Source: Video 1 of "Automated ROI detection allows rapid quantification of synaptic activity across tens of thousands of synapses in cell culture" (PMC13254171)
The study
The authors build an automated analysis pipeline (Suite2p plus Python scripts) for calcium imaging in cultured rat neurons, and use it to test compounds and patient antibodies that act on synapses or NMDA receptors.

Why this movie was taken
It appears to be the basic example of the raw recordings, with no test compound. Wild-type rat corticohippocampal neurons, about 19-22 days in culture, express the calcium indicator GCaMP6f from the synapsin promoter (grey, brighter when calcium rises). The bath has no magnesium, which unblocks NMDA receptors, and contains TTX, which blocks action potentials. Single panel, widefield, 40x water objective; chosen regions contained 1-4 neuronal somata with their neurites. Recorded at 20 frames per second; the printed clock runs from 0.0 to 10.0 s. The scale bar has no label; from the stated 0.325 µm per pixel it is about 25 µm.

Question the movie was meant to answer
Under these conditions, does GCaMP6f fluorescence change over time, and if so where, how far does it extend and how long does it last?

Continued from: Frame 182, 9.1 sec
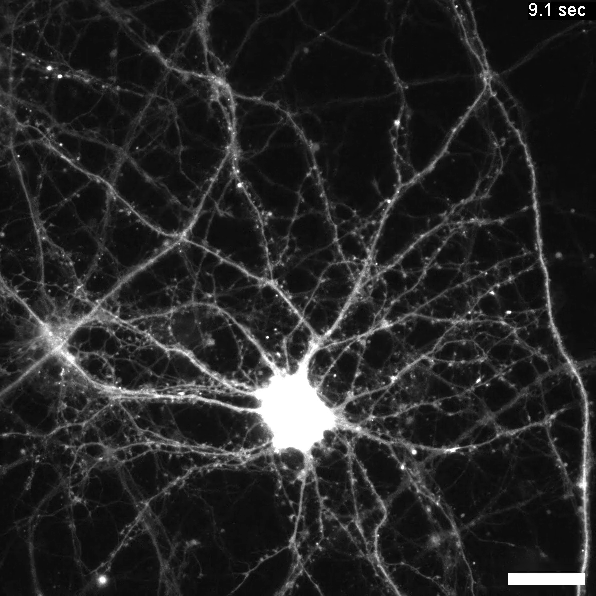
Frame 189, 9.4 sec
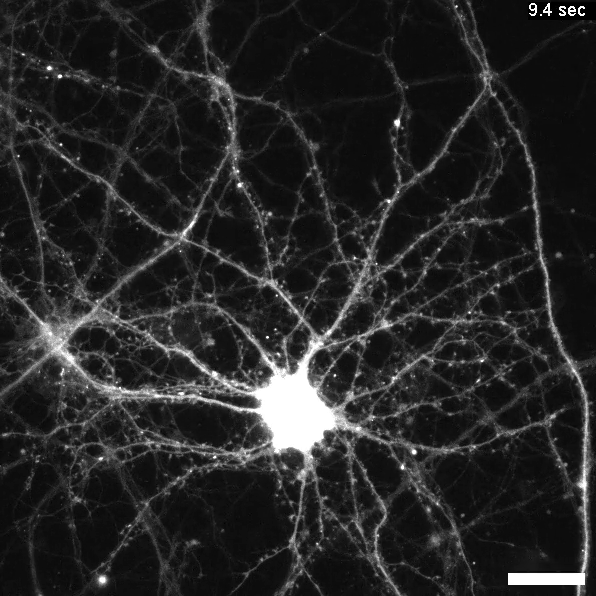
Synapses in the right-hand arbor are mostly clearing their calcium, while entry shifts to other branches and the left-hand dendrite loads once more. The streak on the lower right dendrite loses half its brightness within about 0.15 s, whereas the outer sites and a spot nearer the soma decline a little more gradually through 9.4 s. The streak was bright, so its quick loss points to efficient dilution and removal in the larger shaft and not to a weak input.

The dendrite leading to the left-hand convergence brightens just above its branch point by about 9.2 s and remains bright at 9.4 s, apparently reaching the edge of the junction. This is within about 1 µm of the site active at 5.2 s, so that segment is a recurrent hot spot, probably densely innervated or prone to local store release. The convergence itself does not follow.

The repeatedly active site on the thin upper neurite fires again just after 9.1 s and stays bright. New spots appear at lower left by 9.3 s, then by 9.4 s left of the soma and beside the ascending dendrite. The central neuron's trunks remain steady.

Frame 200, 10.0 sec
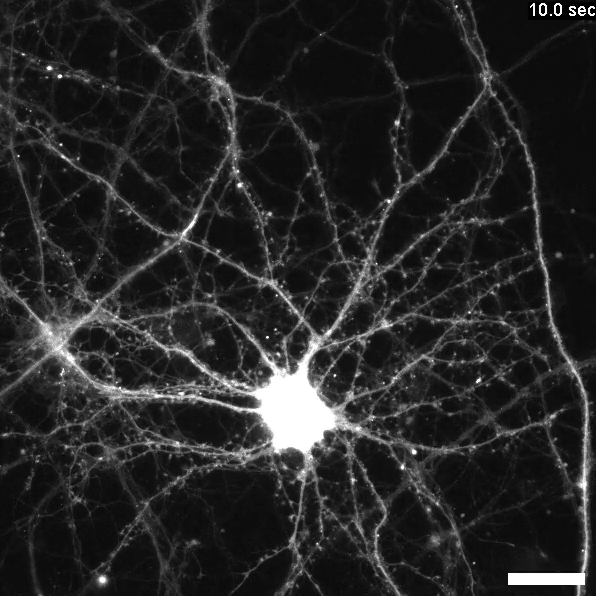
The left-hand dendrite loads with calcium again before its last load is gone, while most synapses elsewhere recover. Just above its branch point the shaft dims at about 9.5 s, then brightens from 9.6–9.7 s into a streak several micrometres long that persists at 10.0 s. Renewed input or local store release would explain this better than slow clearance alone. The long dendrite entering that branch point from the upper left brightens briefly about 45 µm away at 9.8 s, with no visible signal linking them.

The repeatedly active synapse on the thin upper neurite clears from about 9.5 s. A right-hand branch site and a spot beside the ascending dendrite, both lit at 9.5 s, fade within about 0.2 s, and another right-hand site is bright by 10.0 s.

Over these ten seconds, TTX-resistant calcium entry stayed local, lasting tenths of a second to over a second, without any neuron-wide rise in the visible dendrites. This fits miniature, probably NMDA-receptor-dependent transmission; the saturated soma cannot be judged.

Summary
Mature excitatory synapses can release single glutamate vesicles without spikes. Without magnesium block, NMDA receptors can admit calcium, which GCaMP6f reports until buffers, pumps and exchangers clear it. Throughout the movie, scattered sites on the central neuron's arbor and on crossing neurites took up calcium at different times, roughly 30–50 new events per second across the field. Some sites were already active in the first frame; by 0.9 s others had followed. Many rose within a few frames and typically lost half their signal in about 0.2 s. The thin upper neurite flashed repeatedly, including at about 0.9, 1.9, 2.4, 4.0, 5.9 and 9.1 s. The dense right-hand arbor held a little under half of all events, with no clear drift over time. A short streak right of the soma reloaded many times, sometimes in steps, as at 8.0–8.4 s. The dendrite leading to the left-hand convergence loaded separate 4–6 µm shaft stretches at about 2.8–4.5, 5.0–5.9 and 9.1–10.0 s. The central neuron's trunks showed no shared rise, and the arbor as a whole varied by less than 1%, so synaptic calcium probably stayed compartmentalised.

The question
Yes, fluorescence changes: brief, local rises appear at spots on spines or thin neurites, and sometimes along short shaft stretches. Most extend about 1–2 µm, near the limit of the optics; shaft streaks reach about 4–7 µm. Most last tenths of a second. Signals longer than a second are mostly repeated loading (4.0–5.6 s right of the soma), though the left-hand shaft load of 3.5–4.5 s decayed slowly without a repeat. The 0.0, 2.6, 5.0, 7.4 and 10.0 s frames show different sites lit over steady trunks; consecutive frames are needed for durations. The movie answers this clearly for dendrites, but partly overall: the soma is saturated, and crossing neurites blur some origins. This movie has no receptor blocker and cannot by itself prove NMDA-receptor dependence. A companion recording of the same study, in another field, supports it: similar flashes roughly doubled with PDBu and almost vanished (about 280 baseline events in ten seconds to about 5) when the antagonist APV was added with PDBu still present. Its unsaturated soma stayed steady to within 1% at baseline. In other hippocampal cultures under similar conditions, APV also removes about 95% of such events (PMC6541874).

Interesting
1. The left-hand dendrite reloads just above one branch point (5.2, 9.1 and 9.7–10.0 s), within about 1 µm each time, while the branches beyond stay quiet at those moments. This could mean clustered inputs or local store release, with the junction diluting calcium. Recurrence is fairly certain; the cause is not. Other work disagrees about stores: blocking them left event size unchanged in magnesium-free medium (PMC6541874) but lowered event frequency in magnesium (PMC4534843). Depleting stores, blocking NMDA receptors and mapping synapses afterwards would separate these.

2. Some sites return. The one right of the soma is bright at 2.6, 5.0 and 10.0 s but not at 0.0 or 7.4 s, and reloads more than ten times in all, so events noted separately probably share one site. Two outer sites lit at 0.0 s are lit again at 7.4 s. High release probability is likely, though several synapses may overlap and ten seconds is short. Longer recordings with a glutamate sensor would test it.

3. Event durations differ widely. At the small sites, long or stepwise signals break up into quick rises stacked on incomplete clearance, so repeated release explains them better than slow entry. The left-hand shaft is different, since its loads take longer to fall. A larger load, slower clearance or store amplification could explain that; I am unsure which. Simultaneous glutamate and calcium imaging, with store blockers, would tell.

